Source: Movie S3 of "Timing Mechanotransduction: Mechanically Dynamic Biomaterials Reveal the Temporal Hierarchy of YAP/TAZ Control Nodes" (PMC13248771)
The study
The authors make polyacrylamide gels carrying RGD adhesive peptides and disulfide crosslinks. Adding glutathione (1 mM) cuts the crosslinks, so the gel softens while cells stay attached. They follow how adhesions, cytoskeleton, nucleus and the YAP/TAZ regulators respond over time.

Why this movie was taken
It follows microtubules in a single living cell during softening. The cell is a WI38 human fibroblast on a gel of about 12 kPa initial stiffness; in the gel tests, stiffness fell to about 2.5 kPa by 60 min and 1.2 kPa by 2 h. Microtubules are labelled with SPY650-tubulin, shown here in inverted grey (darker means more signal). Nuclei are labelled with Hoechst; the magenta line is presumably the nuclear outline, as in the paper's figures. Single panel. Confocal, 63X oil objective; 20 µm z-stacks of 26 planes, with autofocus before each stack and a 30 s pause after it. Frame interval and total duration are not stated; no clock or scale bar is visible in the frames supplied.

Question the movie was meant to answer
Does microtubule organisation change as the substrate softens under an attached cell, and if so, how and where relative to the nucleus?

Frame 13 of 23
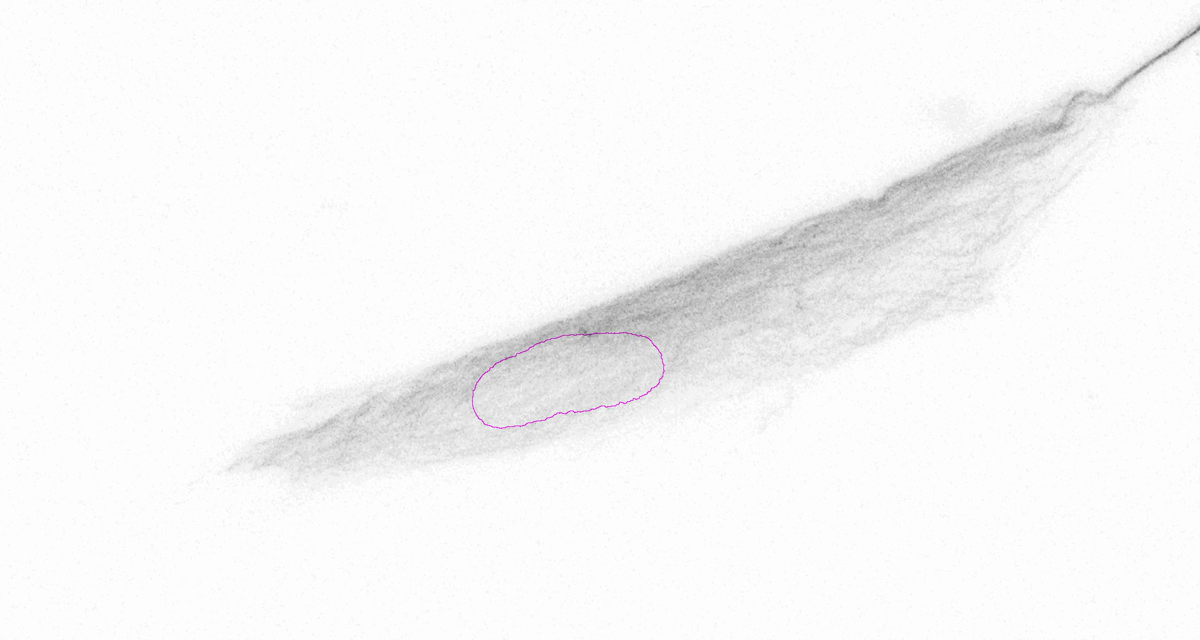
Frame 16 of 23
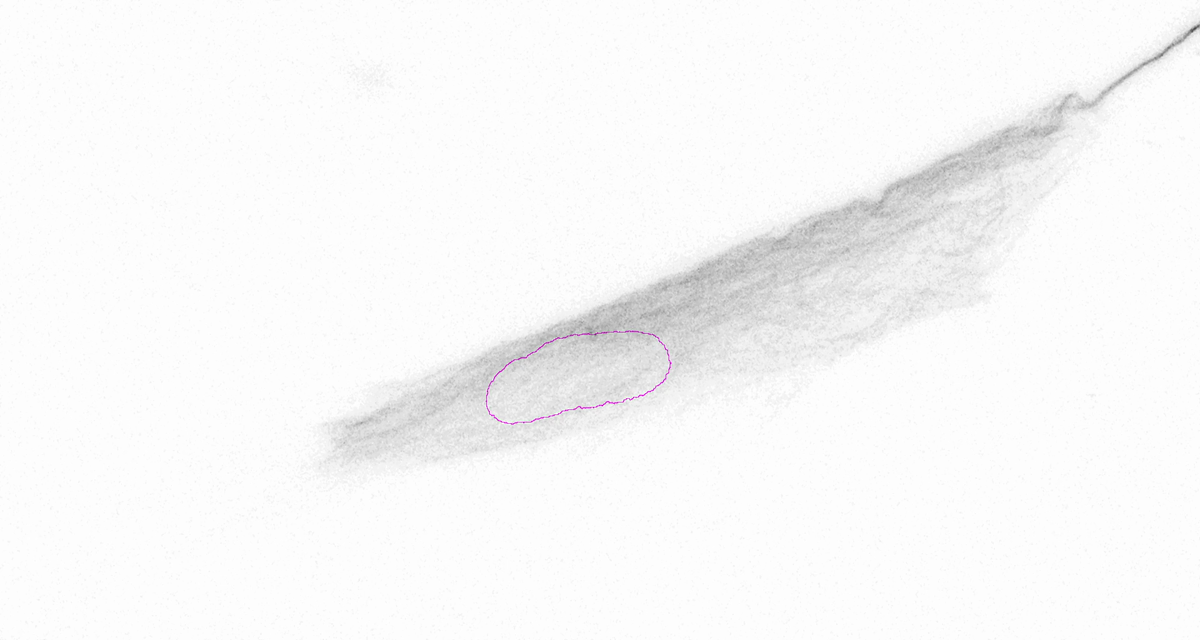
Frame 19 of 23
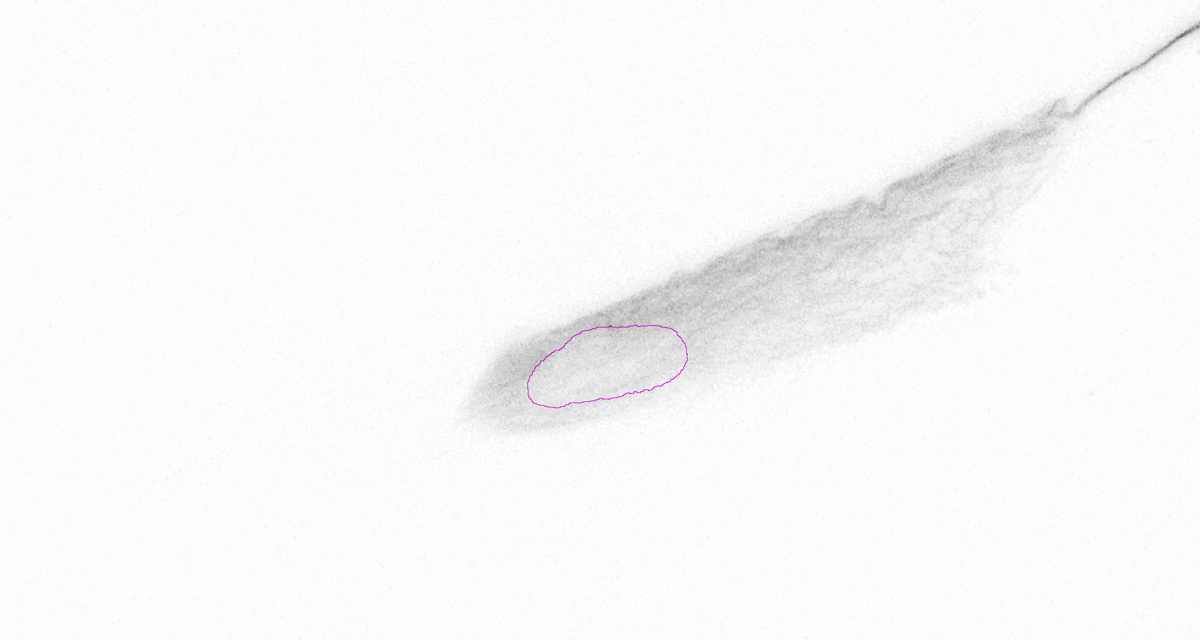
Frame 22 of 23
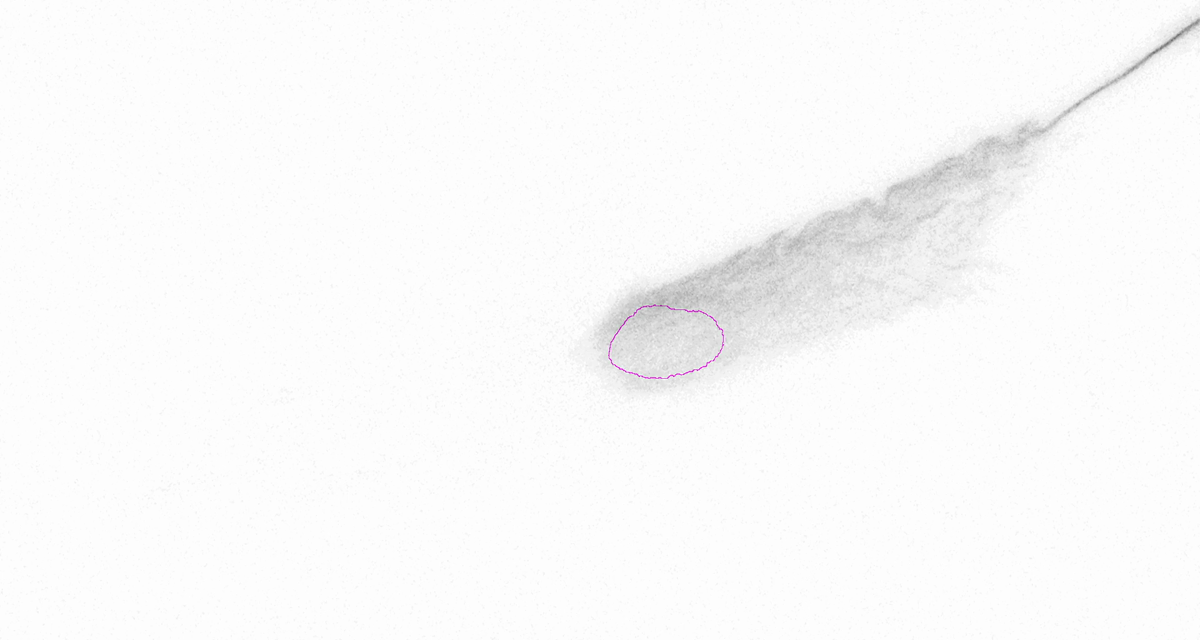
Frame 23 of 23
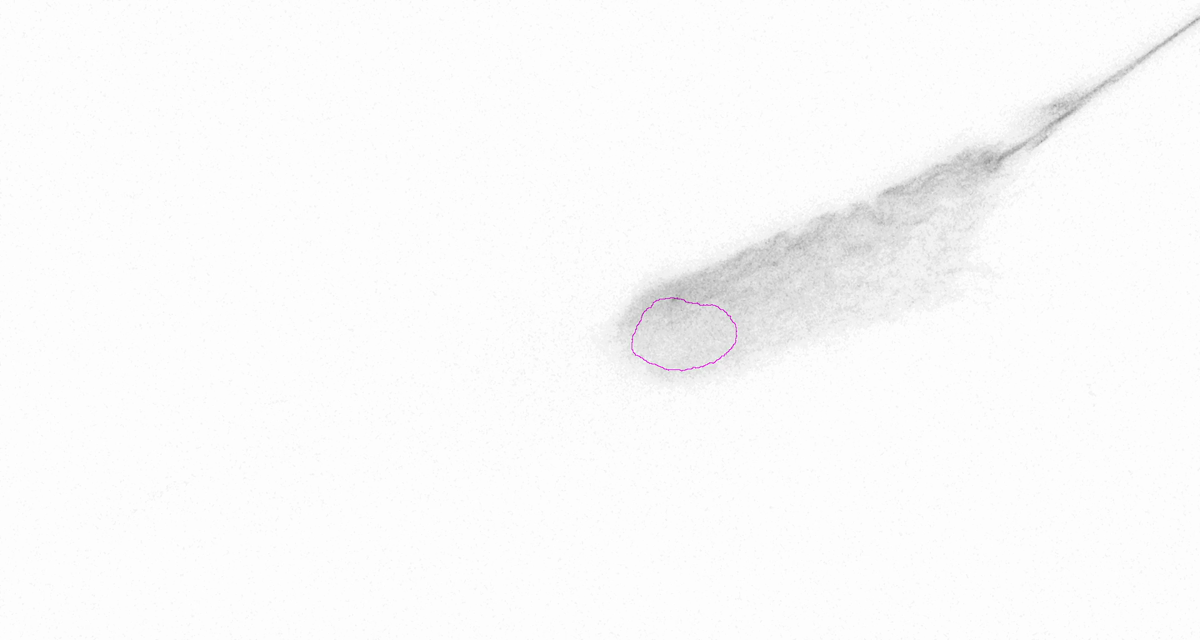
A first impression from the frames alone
The rear recoil slows when the margin reaches the nucleus, then the two move together. Seen, by eye: the gap between rear margin and nuclear rear shrinks until about frame 20, then stays small and nearly constant through frame 23. The margin takes its two largest steps into frames 19 and 20, then slows to about the pace of the nuclear rear, which keeps advancing steadily. The nuclear front also moves forward steadily, at about half that pace. Inference: the slowing may come from the margin running into a deformable nucleus, rather than only from stored tension draining against drag as I wrote in note 7. The nucleus would then act as a plunger that is compressed and pushed at once.

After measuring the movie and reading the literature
Retracting cell rear slows beside the nucleus
In one fibroblast on a softening gel, the released rear edge races in and slows as it nears the nucleus; the nucleus was already shortening beforehand and moves like the cytoplasm beside it, so it does not behave as a stiff stop, although whether it offers softer resistance was not tested.

This rests on one cell and one collapse, and the test that would decide the mechanism, the same collapse without a nucleus or with a softened one, is not available. No force or adhesion was imaged in this movie.

The observation is confirmed. A fibroblast's rear lets go of a softening gel. Its margin advances 83 and 74 px into frames 19 and 20, then 34, 19 and 28. The gap to the nucleus falls from 129 px (frame 18) to 70 and 31, then stays at 26-32 at the main threshold. The ratio of margin to nuclear-rear steps falls from 3.4 to 1.15, so uneven frame intervals cannot explain it. The front is static until the last interval, so neither can drift. A skirt of cytoplasm always separates margin and nucleus.

The first reader suggested the margin runs into the nucleus. A stiff plunger is unlikely. The nucleus shortens before the gap closes, losing 29% of its area by frame 19, and its shortening rate falls after closure. Cytoplasm beside the nucleus moves with nearly the same gradient as the nuclear zone. On synthetic images the same tracking does detect a stiff nucleus, or a large push ahead, and the real field resembles neither.

Some measurements favour the reader. Slowing and closure coincide within one frame. The nuclear rear takes its largest step in that interval. The nuclear front continues to speed up afterwards, from 11 to 15 px, and shortening ahead of it rises slightly. A soft, resisting nucleus therefore remains possible; I give it 15%.

The reading I prefer, at 65%, is that the cell body contracts with a velocity that decays from free rear to anchored front. Once the thin tail is used up, the margin is the back of a slower zone. During closure, material behind the nucleus moved 68 px and the nuclear rear third 41-47 px. Fading tension contributes, because the nuclear rear slows from 35 to 24. This is inference from motion.

It repeats in 0 of 2 other movies. In Movie S1 a notch advances 93, 59, then 6 px, stopping at least 42 px from the nuclear edge, and the gap then widens to 83. Spikes remain attached there, so the test is confounded. Movie S2 has no collapse.

The paper reports late rounding and nuclear shortening in fixed cells (Figure 2e), and its Movie S3 stills end before the collapse. Figures 3 and 7 do not show this timing either. PMC8730821 already describes boundary motion shaping the nucleus without contact. What is left as new is a frame-by-frame record in one cell.

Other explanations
Nucleus as soft resistance, the reader's deformable plunger (about 15% as main cause): coincidence in time, the nuclear rear's largest step at closure and a still-accelerating nuclear front favour it. Shortening before closure, falling strain rate afterwards and equal motion beside the nucleus speak against a distinct nuclear role. A nucleus about as stiff as cytoplasm is indistinguishable here. A stiff plug is unlikely (under 5%).
Burst of stored tension or adhesion loss fading (about 15% alone): nuclear rear falls 35 to 24 after f20, but in 20->21 margin speed falls by more than half while nuclear rear falls about 15%, so it is not the whole cause. Likely contributor.
Peeling of adhesions from tail to subnuclear zone: fits the same velocity field, no adhesion marker; not separable from the best reading.
Uneven interval, threshold, bleaching, drift (under 3%): step ratios, five thresholds and static front.

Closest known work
PMC8730821 (Viscous shaping of the compliant cell nucleus; opened in passages) is nearest: moving cell boundaries stress the nucleus through cytoplasm with no direct contact, the nucleus deforms at a rate proportional to boundary speed, and nuclei in trypsinized cells round because of the retracting boundary. Same: shortening before closure, fastest while the margin is fast. Differs and left as new: only the frame-by-frame margin-nucleus record of one one-sided collapse on a softening gel.
PMC10165398 (rounding during detachment; opened in passages): HeLa rounding after Accutase is ROCK-dependent; no margin-nucleus timing in passages seen.
PMC6627020 (nuclear recoil and speed in pores; abstract only): different geometry.
PMC5673577: not available.
PMC13248771: source, opened.

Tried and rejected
Template matching of the upper-right fibre: it slides along itself and hit the search limit, so unusable for drift. Frame 2 nuclear area in a check was an outline-fill error, fixed in a check. Gain-3 view washed out. S1 tracking in three directions: 'up axis' jumps where spikes enter the band; only up-right notch and up-left edge read. S1 up-left edge also shows steps of 17, 9, 6 at gaps of 84-95 px, slow-down without closure. No nucleus-free model was simulated. A check's push case is large; a smaller push might be missed. Figure 6a's scale bar implies a nucleus about 40 um long, outside Figure 2e values for most cells, so px only.

